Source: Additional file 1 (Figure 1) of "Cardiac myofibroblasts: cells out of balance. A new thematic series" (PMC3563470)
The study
This is an editorial introducing a series of papers on cardiac fibrosis, not a full experimental report. It uses one movie from the author's laboratory, an in vitro scratch assay, in which a strip of a confluent cell layer is removed to leave a denuded region. The assay is used to assess myofibroblast migration.

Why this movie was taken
It illustrates the behaviour of primary rat cardiac myofibroblasts (first passage), cultured in DMEM/F12 with fetal bovine serum in a Zeiss live-cell incubation chamber. Virtually all cells in view are said to be myofibroblasts, identified by αSMA and ED-A fibronectin expression; these markers are not shown in the movie. No drug treatment or comparison group is mentioned. It is a single greyscale panel with black side bars, unlabelled and apparently phase contrast (the paper does not name the optics). The bright round objects are not identified in the paper. About 16 h is compressed into 10 s; frame interval and scale are not given, and no clock or scale bar is visible.

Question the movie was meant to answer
How do cardiac myofibroblasts behave after a scratch, both beside the denuded region and farther from it?

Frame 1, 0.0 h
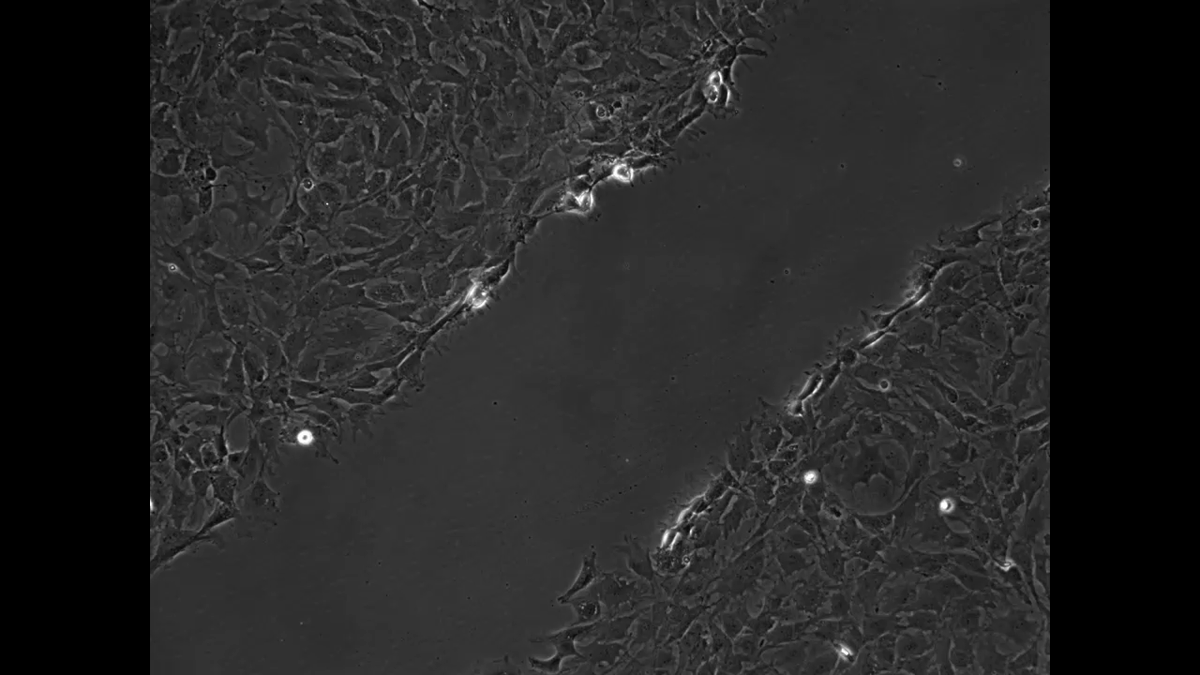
These two sheets are cardiac myofibroblasts, the contractile, matrix-secreting cells that fibroblasts become in injured heart and, in other work, also on stiff culture plastic. Their αSMA-containing stress fibres pull on the substrate through large focal adhesions, while ED-A fibronectin helps maintain the phenotype; neither marker is visible here. Strong adhesion and contractility tend to slow migration, so the scratch asks how such cells behave when neighbours vanish on one side. Loss of contact normally lets Rac- and Arp2/3-driven actin assembly push lamellipodia into free space, with myosin II drawing the cell body after them. Cells deeper in the sheet, still hemmed in, serve as the internal comparison.

The layer appears freshly wounded. The denuded strip holds no spread cells, and both margins are cord-like, with thick, bright cells probably peeled back or recoiled after the sheet's tension was cut. Fine spikes along the margins could be retraction fibres or early protrusions; one frame cannot separate them. Behind the edge, flat polygonal and spindle-shaped cells remain packed in varied directions, with no common orientation toward the gap. One unusually broad, disc-like cell lies in the lower sheet. The few bright, rounded cells are thick and weakly attached, so may be dividing, dying or damaged.

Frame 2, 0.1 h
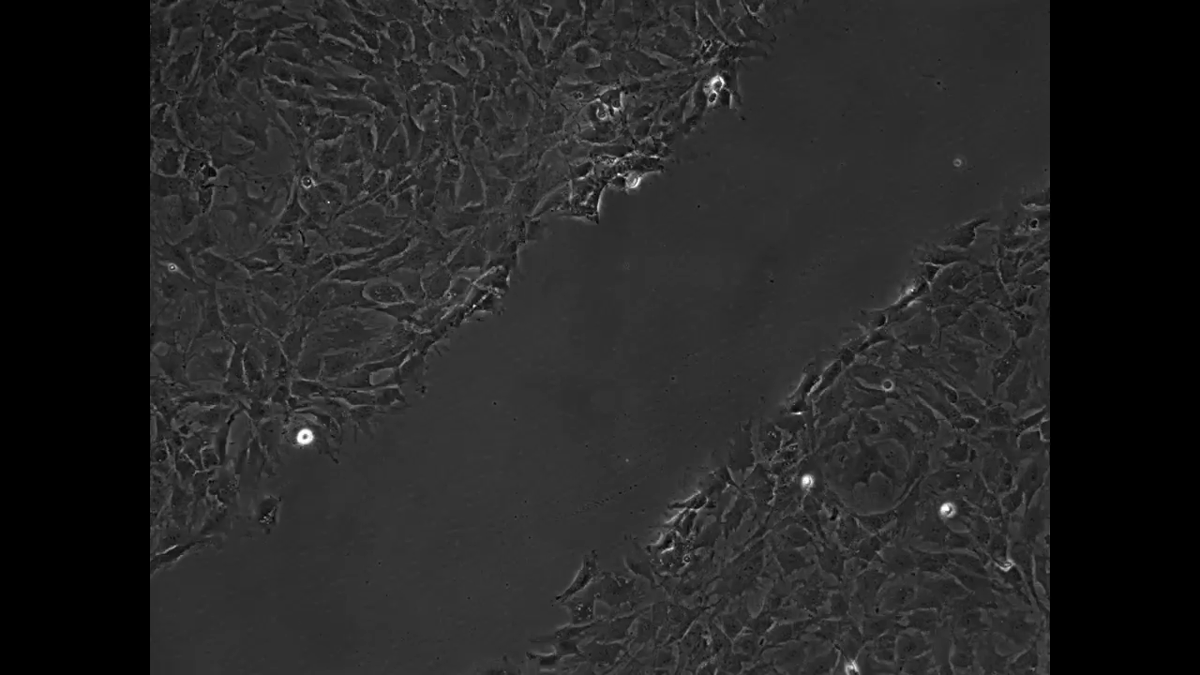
The wound-edge myofibroblasts are flattening and re-anchoring, the first step toward migration. Within one imaging interval, probably no more than about 20 minutes, much of the thick, cord-like rim has loosened on both margins: several bright clumps dim into flatter, separately outlined cells, which supports the idea that they had been peeled back or had recoiled. This is probably integrin re-engagement with matrix left on the dish, plus actin-driven spreading, since it is early for a response that needs new gene expression.

On the upper margin, one clump has become an angular cell with a corner pointing into the gap and concave sides. That shape suggests actomyosin tension strung between a few adhesions, so this cell is already gripping and pulling. Other edge cells still bulge brightly, so recovery is uneven, and near the lower-left end a small cell now stands apart from its neighbours.

The gap has not clearly narrowed, and deeper cells largely keep their positions: the early response is concentrated at the free edge.

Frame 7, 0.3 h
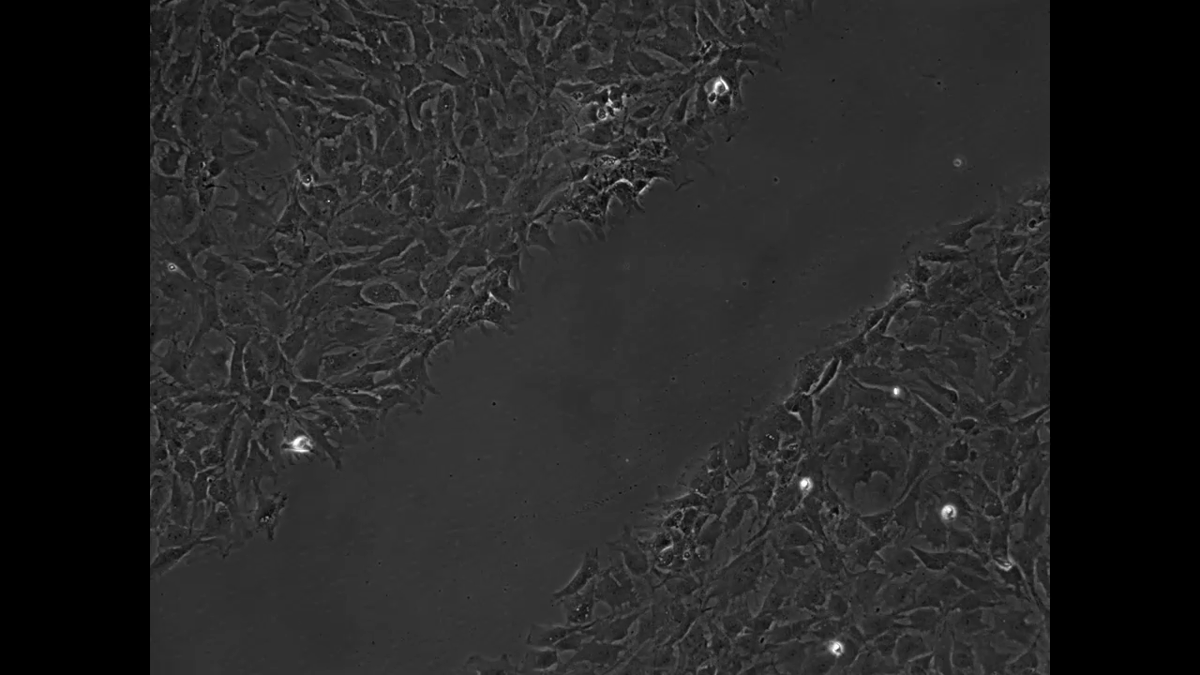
The wound-edge myofibroblasts have moved from re-anchoring to protruding. Along the upper margin they now send thin, curved, fan-like sheets into the gap, most clearly where the angular cell had a taut corner and concave sides; that outline has given way to broad, scalloped protrusions. These are probably lamellipodia, with Rac- and Arp2/3-driven actin assembly outpacing the myosin tension that held the edge inward. Such sheets suggest that some margin spikes were active protrusions, though others may still be retraction fibres.

The thick rim has flattened further on both sides. The lower margin has fewer obvious fans, so the response is uneven. The gap narrows only locally, by cell spreading: edge cell bodies have barely advanced, and deeper cells show small shape changes without collective movement toward the wound.

Near the upper sheet's lower-left edge, a smooth, bright round cell has become irregular and spiky. It may be re-spreading, but blebbing or death remains possible.

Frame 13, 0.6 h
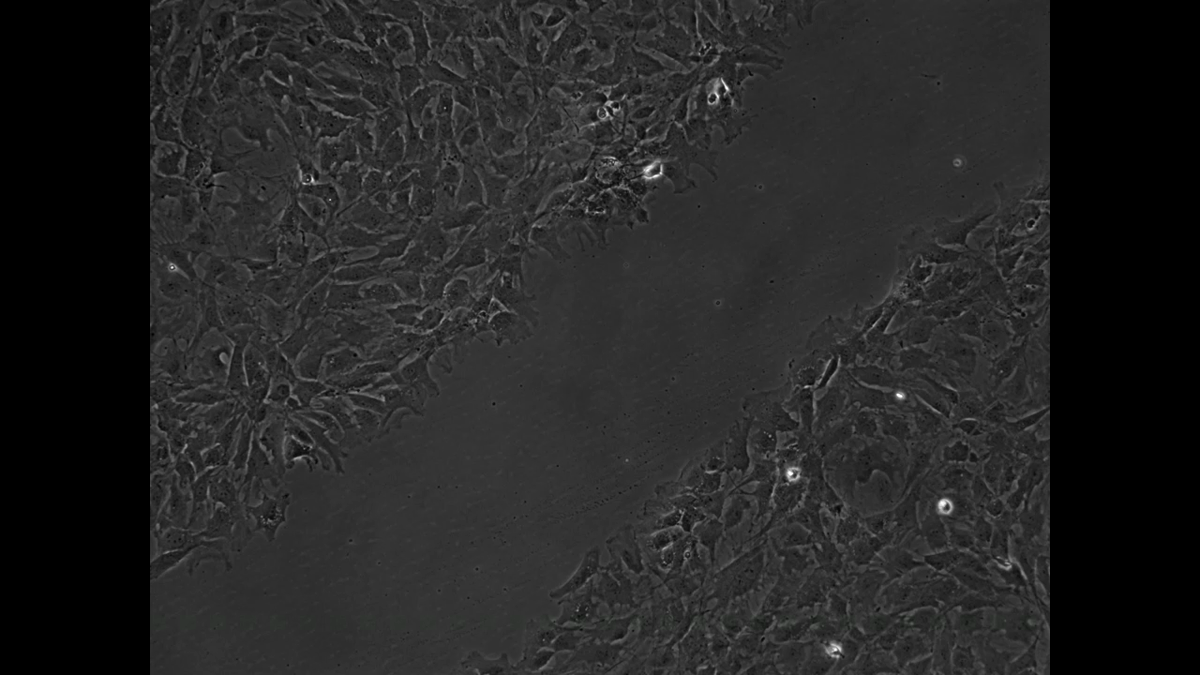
The lower wound edge is now catching up: its myofibroblasts push broad, thin lamellae past the old cord-like rim into the gap, so its earlier lack of fans was mostly a delay. On the upper margin, former spikes and scallops have widened into fans with concave sides, as expected if actin-driven protrusion is forming new adhesions while myosin II keeps the edge between them taut. Cell bodies still lag, so the slight narrowing comes mainly from spreading rather than translocation.

The spiky, bright cell near the upper sheet's lower-left edge has lost its bright halo, and a flat, angular cell now occupies its place. That favours re-spreading over death. In contrast, a bright, compact cell has appeared in the thick part of the upper rim; it may be rounding up after damage or contraction, and division cannot be excluded.

Deeper cells in both sheets change outline slightly but keep their neighbours, with no collective drift toward the wound.

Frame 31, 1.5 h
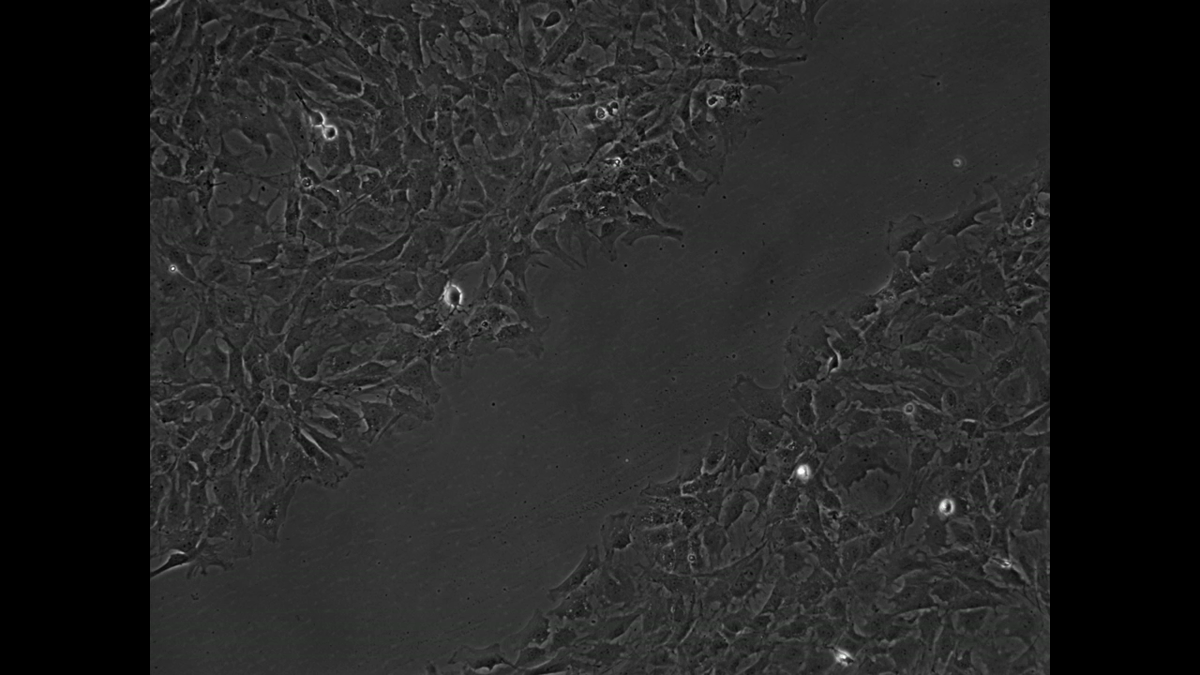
The wound-edge myofibroblasts are polarising: the broad fans of the previous hour are lengthening into directed processes, and some cells are stretching across the margin. On the upper edge several now reach into the gap as tapered, concave-sided protrusions, while the lower edge extends wide, thin lamellae. Actin polymerisation probably drives the fronts while adhesions and myosin II hold the cell rears. Closure is brisk: the open area falls from about 90% of its starting value at 0.6 h to about 80% now, mostly by extension of these fronts. The cells lead as separate tips, not as one smooth front.

Away from the edge, a bright cell appeared deep in the upper sheet and had flattened again by about 1.2 h. A touching pair of round cells is now visible elsewhere in that sheet, and a cell just behind the upper margin has rounded up with fine fibres still anchoring it. These suggest mitosis, though chromosomes are not resolved and detachment or death is possible.

The compact cell in the upper rim was gone by 0.9 h, having re-spread or detached. Deeper cells still show no collective drift.

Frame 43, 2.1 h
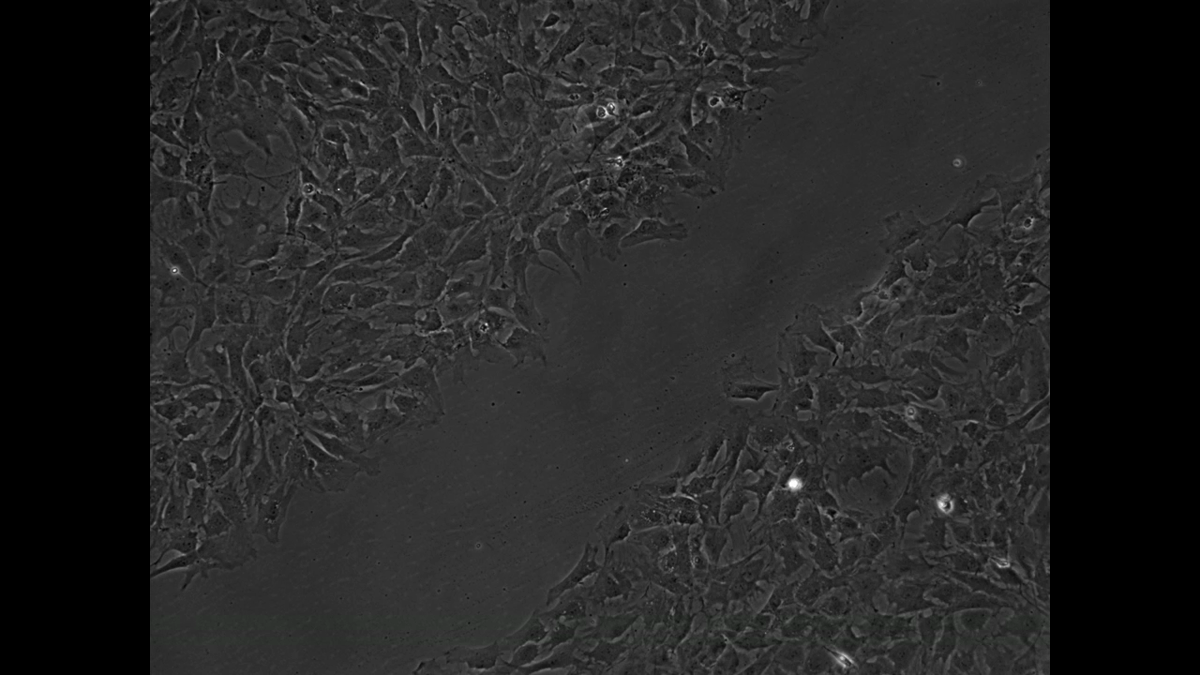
The leading myofibroblasts are starting to move their bodies as well as their fronts. On the lower edge, a flat lamella that jutted into the gap at 1.5 h now holds a dark, spindle-shaped cell body, and on the upper edge the concave-sided tip has filled out into a broader cell reaching forward. Probably myosin II is pulling the body toward new front adhesions while rear ones release. Both cells stay close to their sheets, and the gap narrows only slightly.

Proliferation looks likely behind the edge. The rounded, fibre-anchored cell near the upper margin was replaced by about 1.8 h by two adjacent dark bodies that have since flattened, which strengthens the case for mitosis. The touching round pair deeper in that sheet also flattened, as re-spreading daughters would. In contrast, a compact bright cell in the lower sheet has shifted slightly without spreading, so it may be loosely attached or dying. Deeper cells still show no collective advance.

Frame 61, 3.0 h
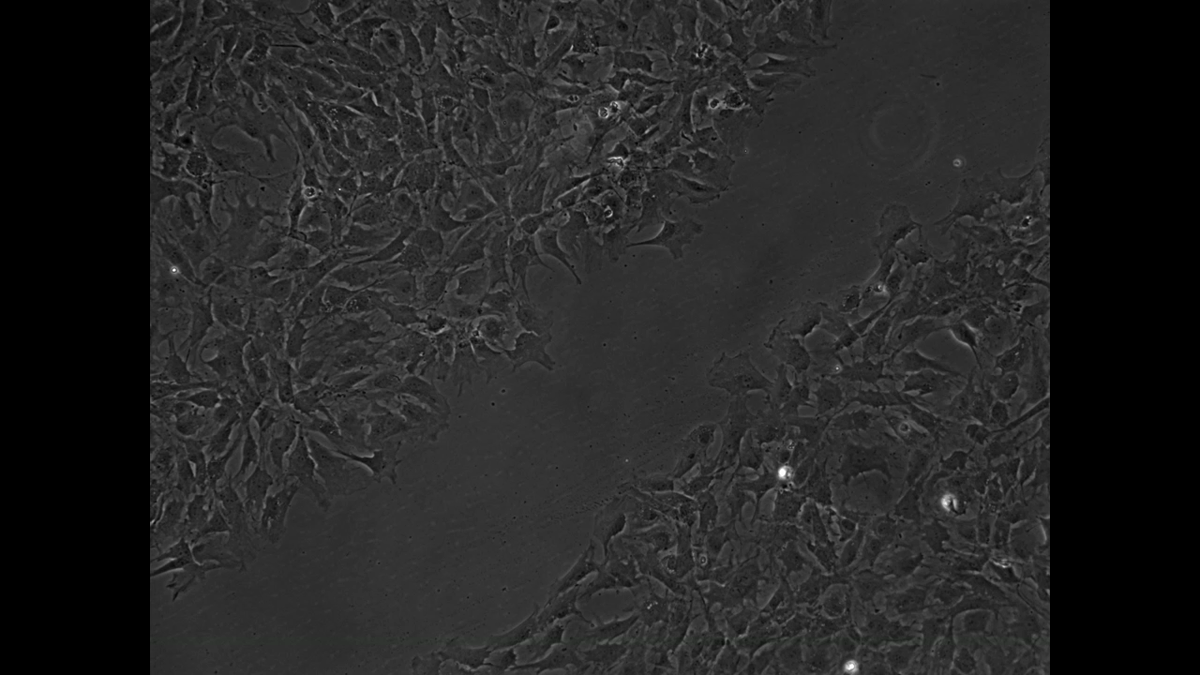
The edge myofibroblasts are cycling between contraction and spreading, so they gain ground in small steps. The dark, spindle-shaped cell on the lower margin flattened by about 2.4 h into a broad, ragged-fronted cell that advanced only slightly. Its earlier shape may therefore have been a passing contraction rather than the clear body advance I suggested. On the upper edge, the leading cell has splayed into a multi-pointed fan while keeping a thin, taut rear, probably because new front adhesions form faster than rear ones release.

Cells inside the sheets also change shape strongly. By 3.0 h a cell in the lower sheet is drawn into a taut shape beside a smooth, lens-shaped opening, as if myosin II tension were pulling neighbour contacts apart, although thin lamellae could still cover the opening. Deep in the upper sheet a cell became thick and bright at 2.4 h, lay as dark bodies beside a curved border at 2.7 h and had flattened by 3.0 h, which fits division at least as well as contraction.

The bright cell near the bottom of the lower sheet, alternately spiky and round since the start, dims and then brightens again while shifting over its neighbours. That favours weak attachment over entry into mitosis. Deeper cells change shape and jostle locally, without collective drift toward the wound.

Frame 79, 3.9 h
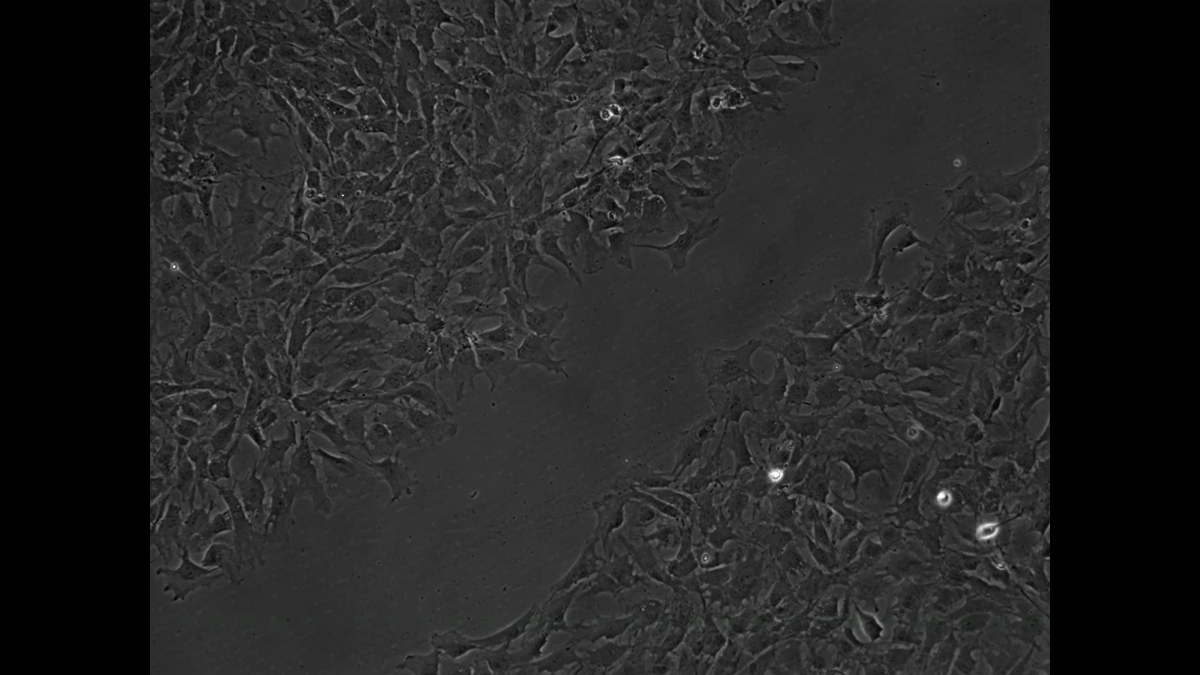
The myofibroblasts are pulling against their own adhesions as they advance, so the margin gains ground cell by cell. On the lower edge, a broad leading cell has stretched by 3.6 h into a body reaching into the gap with a long, thin stalk back to the sheet, probably because its rear adhesions release more slowly than its front moves. The upper leading cells extend their tips only slightly. In the lower sheet, the broad, disc-like cell draws its border into concave arcs, as myosin II tension between fixed adhesions would do.

The taut cell beside the lens-shaped opening probably was not simply contracting, as I suggested: at 3.3 h it had become two bright, joined bodies with long processes at both ends, resembling cytokinesis, and by 3.6 h these had flattened and the opening had filled. Elsewhere in that sheet, one cell has rounded into a bright oval and another, nearer the bottom, has become thick and lens-shaped; both may be about to divide. Two compact bright cells stay unspread; their fate is unclear. Deeper cells show no collective drift.

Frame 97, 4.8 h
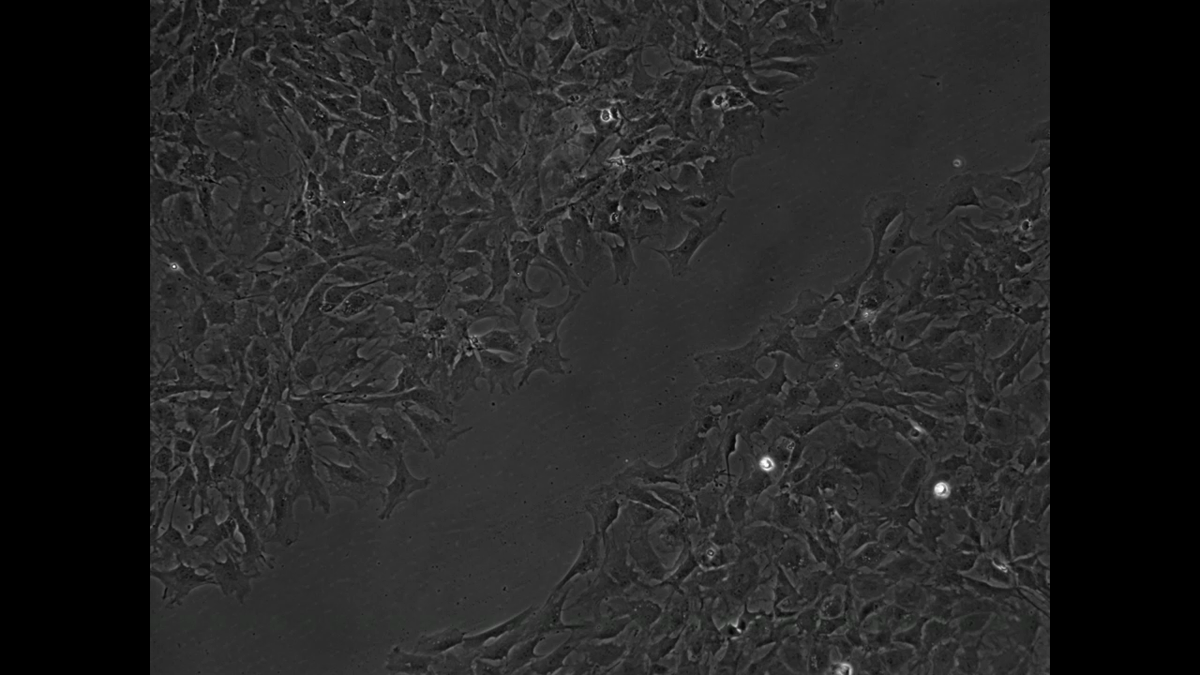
The myofibroblasts keep dividing within the sheet while those at the edge advance mainly by extending their fronts. In the lower sheet, the bright oval cell opened into two curved, angular bright bodies by 4.2 h and had flattened by 4.5 h. The lens-shaped cell nearer the bottom briefly became bright and two-lobed, then flattened into two dark bodies. Both sequences fit cytokinesis followed by daughter re-spreading, though chromosomes remain unresolved. Another cell has since brightened not far away. The two compact bright cells still have not spread, despite small shifts, which favours weak attachment or death over ordinary mitosis.

The broad, disc-like cell has filled its concave arcs with thin lamella by 4.8 h, so its retraction was reversible, probably as actin protrusion regained ground over myosin tension.

At the wound, the stalked lower cell widens its front but keeps its tether, a neighbouring lamella reaches farther into the gap, and an upper-edge cell stretches into thin arms. Rear adhesion probably still limits body movement, but extension of the fronts keeps closing the gap, now to about 60% of its starting area. Deeper cells still show no collective drift.

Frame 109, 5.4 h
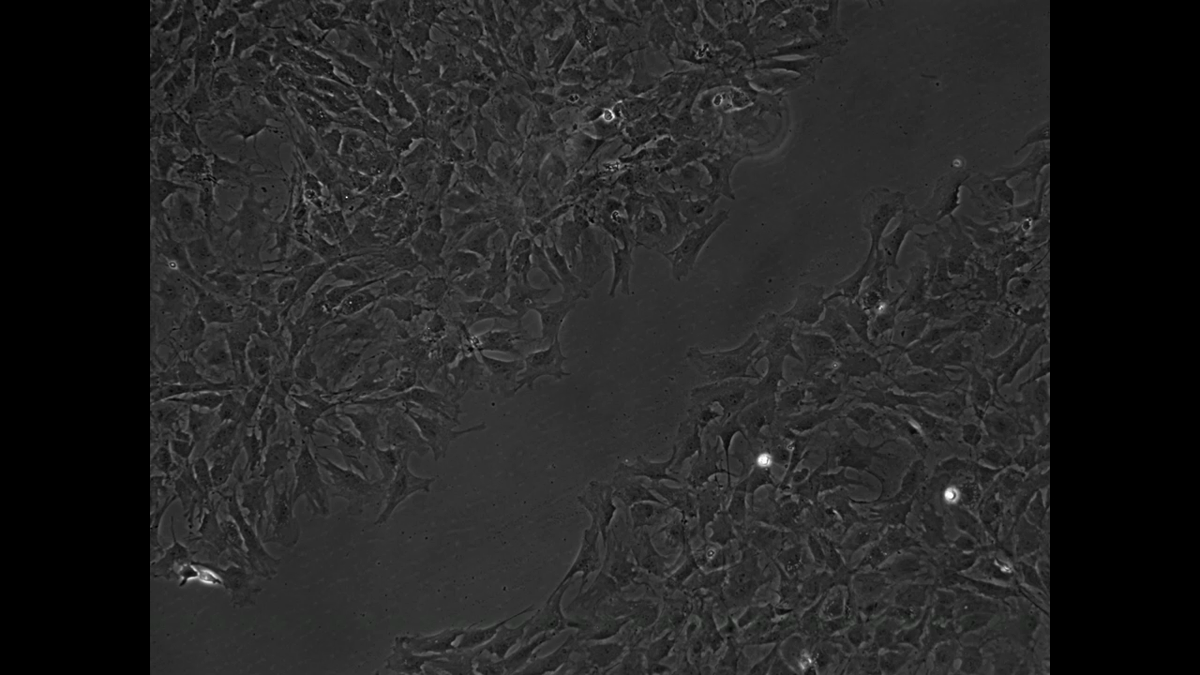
Division now probably reaches the free edge, so wound-facing myofibroblasts need not stop proliferating to migrate. At the lower-left end of the upper margin, a flat leading cell pulled into a bright, rounded body by 5.1 h while thin fibres kept it anchored, and by 5.4 h it had drawn out into an elongated bright body beside a dark, angular one. That order fits mitotic rounding followed by cytokinesis, but two separate daughters are not yet clear, and strong contraction remains possible.

Elsewhere on the upper margin, leading cells hold narrow, pronged fronts in the gap, with concave edges strung between them as expected from tension between adhesions; the smooth disc outline there is an out-of-focus object passing over the cells, not a lamella. Opposite, a leading cell has contracted from a broad fan into a dark, narrow body, so individual cells still alternate advance and retraction, while the gap as a whole closes a little further.

The disc-like cell in the lower sheet has reopened a concave border, suggesting that myosin tension has regained ground. Deeper cells change shape without collective drift.

